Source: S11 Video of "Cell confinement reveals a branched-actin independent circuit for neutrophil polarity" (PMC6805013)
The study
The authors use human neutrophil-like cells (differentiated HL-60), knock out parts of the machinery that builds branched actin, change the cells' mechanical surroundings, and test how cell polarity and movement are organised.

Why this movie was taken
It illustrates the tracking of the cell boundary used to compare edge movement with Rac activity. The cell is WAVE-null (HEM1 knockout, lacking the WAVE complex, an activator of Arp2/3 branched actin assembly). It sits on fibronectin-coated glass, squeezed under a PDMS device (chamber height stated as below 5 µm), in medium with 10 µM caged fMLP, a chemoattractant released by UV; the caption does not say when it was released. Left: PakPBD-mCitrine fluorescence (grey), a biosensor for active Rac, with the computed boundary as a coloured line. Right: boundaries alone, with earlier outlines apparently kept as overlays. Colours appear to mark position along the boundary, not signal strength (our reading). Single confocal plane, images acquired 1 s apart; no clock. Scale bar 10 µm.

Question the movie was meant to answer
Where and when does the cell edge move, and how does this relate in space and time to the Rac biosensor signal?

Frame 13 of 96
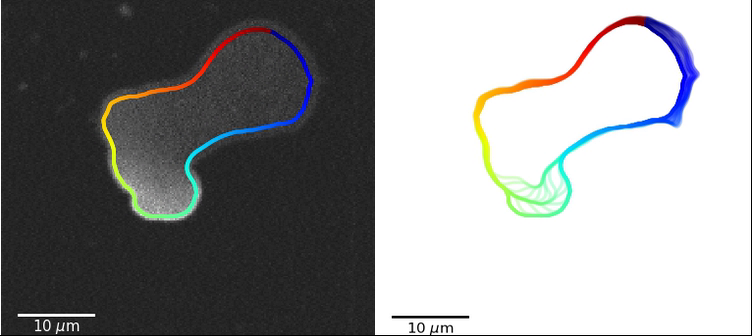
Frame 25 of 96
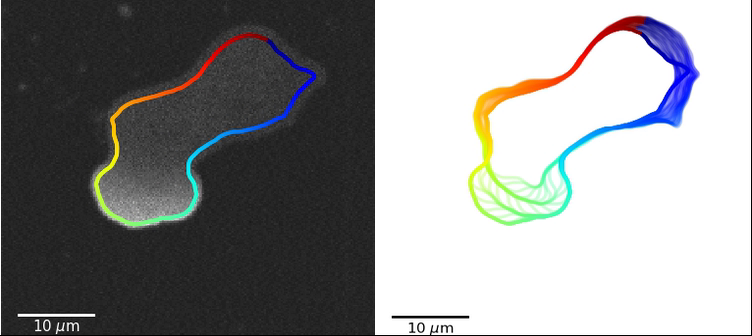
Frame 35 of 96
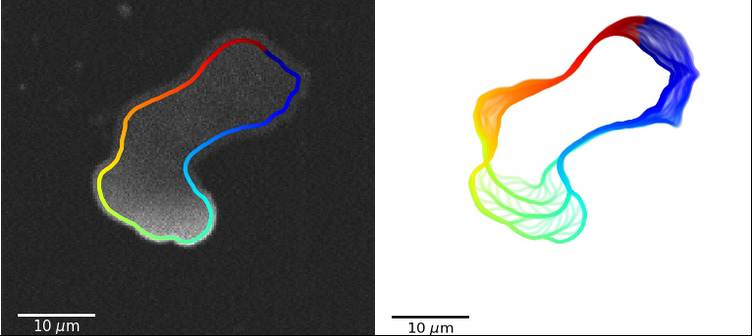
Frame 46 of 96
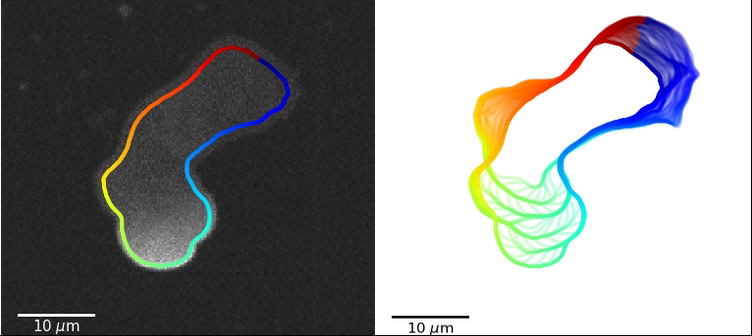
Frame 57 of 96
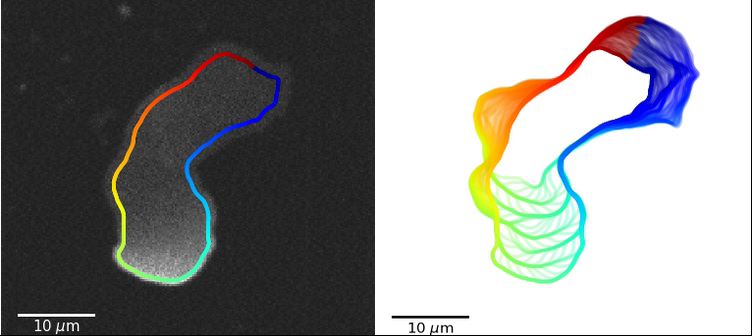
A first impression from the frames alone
The local Rac peak follows the travelling protrusion, and Rac-bright edge can stay still. Seen: the outer flank is Rac-rich in frames 1-9 but barely advances. The biosensor peak sits on the outer lobe in frames 77-82, after the zone has gone out and is returning or back at the tip. Notes measured the lowest Rac 2-3 s before protrusion and a higher level 3-5 s after. Established: Rac normally promotes protrusion through WAVE and Arp2/3, a link lost here. Inference: at this fine scale Rac may be activated by new or expanded edge, or may help stabilise it, for example by rebuilding cortex, instead of triggering it. Probe carried by inflow could mimic the lag.

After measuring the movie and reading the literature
Rac signal brightens seconds after edge advances
In a squeezed neutrophil-like cell whose front advances by a bulge sweeping back and forth, the Rac signal at the edge is on average a little lower just before the bulge arrives and higher a few seconds after it passes, a delay the original paper had already measured in 35 such cells.

Cause could not be tested: no movie has a volume marker at this speed, or a local Rac switch. What can be tested is timing, and the paper has already published that.

This WAVE-null cell moves forward by a bulge that runs from side to side. I rebuilt the outline in every frame; there were no repeated frames, little bleaching and no clipping. The edge velocity shows a clean zigzag. With slow changes removed, Rac at the edge is lowest 2 s before an advance and highest 4 s after, beyond every shifted control. Averaged over passes it goes from 98.9 to 108.0. By sweep mean the rise is seen in 10 of 10 sweeps, but in 83% of single passes, and mid-zone passes failed to rise in two sweeps. The first reader's second point also holds: in frames 1-9 the brightest edge does not move, and at frames 77-80 the Rac peak lies away from the protrusion. By 81-82 it has moved.

The delay repeats in one more WAVE-null cell (+4 s) and weakly in one wild-type cell (+3 s), but the dip before the advance does not. Two further cells and the actin movie could not be measured. The lag is therefore not shown to be special to losing WAVE.

Sampling geometry gives far too small a change, though slow movement of the Rac zone can contribute. A spot fixed on the glass dims as the edge leaves it, so brightening belongs to the moving edge. Inflow from the dim rear is unlikely; local inflow, thickness and binding time of the probe remain possible. That expansion activates Rac, or that Rac stabilises new edge, is inference.

The paper reports that extension precedes Rac by 6 s in 35 WAVE-null cells, 9 s in wild type, and argues for a permissive Rac zone and bleb-based feedback. Fig 6 and S5 Fig appear to use this very cell, including Rac-rich edge that does not protrude. Fig 5 and S4 Fig add no edge timing. Other cells order Rac and protrusion differently: almost no delay in A431, a Rac low at peak speed in HT1080.

What is left is small: larger gain at zone borders in 7 of 8 testable sweeps, and decay between passes at short intervals that weakens at long ones, in one cell and open to regression to the mean. Verdict: real, correctly read in outline, already in the source paper.

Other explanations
1) Probe filling, thickness or binding time (30%). For: no ratio correction is described for edge fluorescence; the mean rise is small, about 8%. Against: rear cytosol is dim (about 25 units at front-edge markers 20-24), whereas the newly advancing edge already has 102, so bulk inflow from the rear is unlikely; inflow of bright local cytosol stays possible.
2) Geometry or slow movement of the Rac zone (10%). Synthetic rim and uniform cells fluctuate by only 0.13 and 0.01 units against 5.98 real, but their small residue has a similar sign for the rim (maximum +1 s), and the time-smoothed real image alone gave a dip (-0.24 at -2 s) and maximum at +9 s, so slow zone movement can contribute. A spot fixed in the lab gets dimmer (101 to 80) as it becomes deeper: the rise is a property of the moving edge only.
3) Rac triggers each advance locally within a second (5%). Against: signal is lowest before advance in this cell, and bright flank stays still. A permissive broad zone is compatible.
4) Cortex rebuilding: untested; S9 shows new bulges faint for F-actin by eye, but its lag could not be measured.

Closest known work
Nearest: PMC6805013 (source, opened in passages): same experiment, apparently same cell, same delay, same inference; only pass-by-pass kinetics are left. PMC8942371 (passages opened): HT1080, Rac-GTP raised before protrusion and lowest at peak speed, limiting protrusion; different order and cell type. PMC10724141 (passages opened): A431, Rac and protrusion with almost no delay, with a volume marker. PMC13364714 (passages opened): melanoma leader blebs, Rac1 high at the bleb base, photoactivated Rac1 at the tip stalls elongation; different layout. PMC10297213 (passages opened): model where speed follows the rate of GTPase activation. PMC10553818 (search listing only): local negative feedback on Rac in HL-60. Machacek 2009 seen only as a reference.

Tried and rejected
Whole-boundary S10 correlation: noise from tail and label, replaced by front only. F-actin lag in S9: outline followed noise, no conclusion. S12 right cell: 63% of frames touch the border and the tracked object switched, discarded; S10 second cell: seed missed. Dimming at a fixed spot as Rac loss after a pass: rejected, depth explains it. Universal decay between passes: not supported at long intervals. A rise at every pass: not supported (83%). The outer-lobe claim through frame 82: narrowed to frame 80.

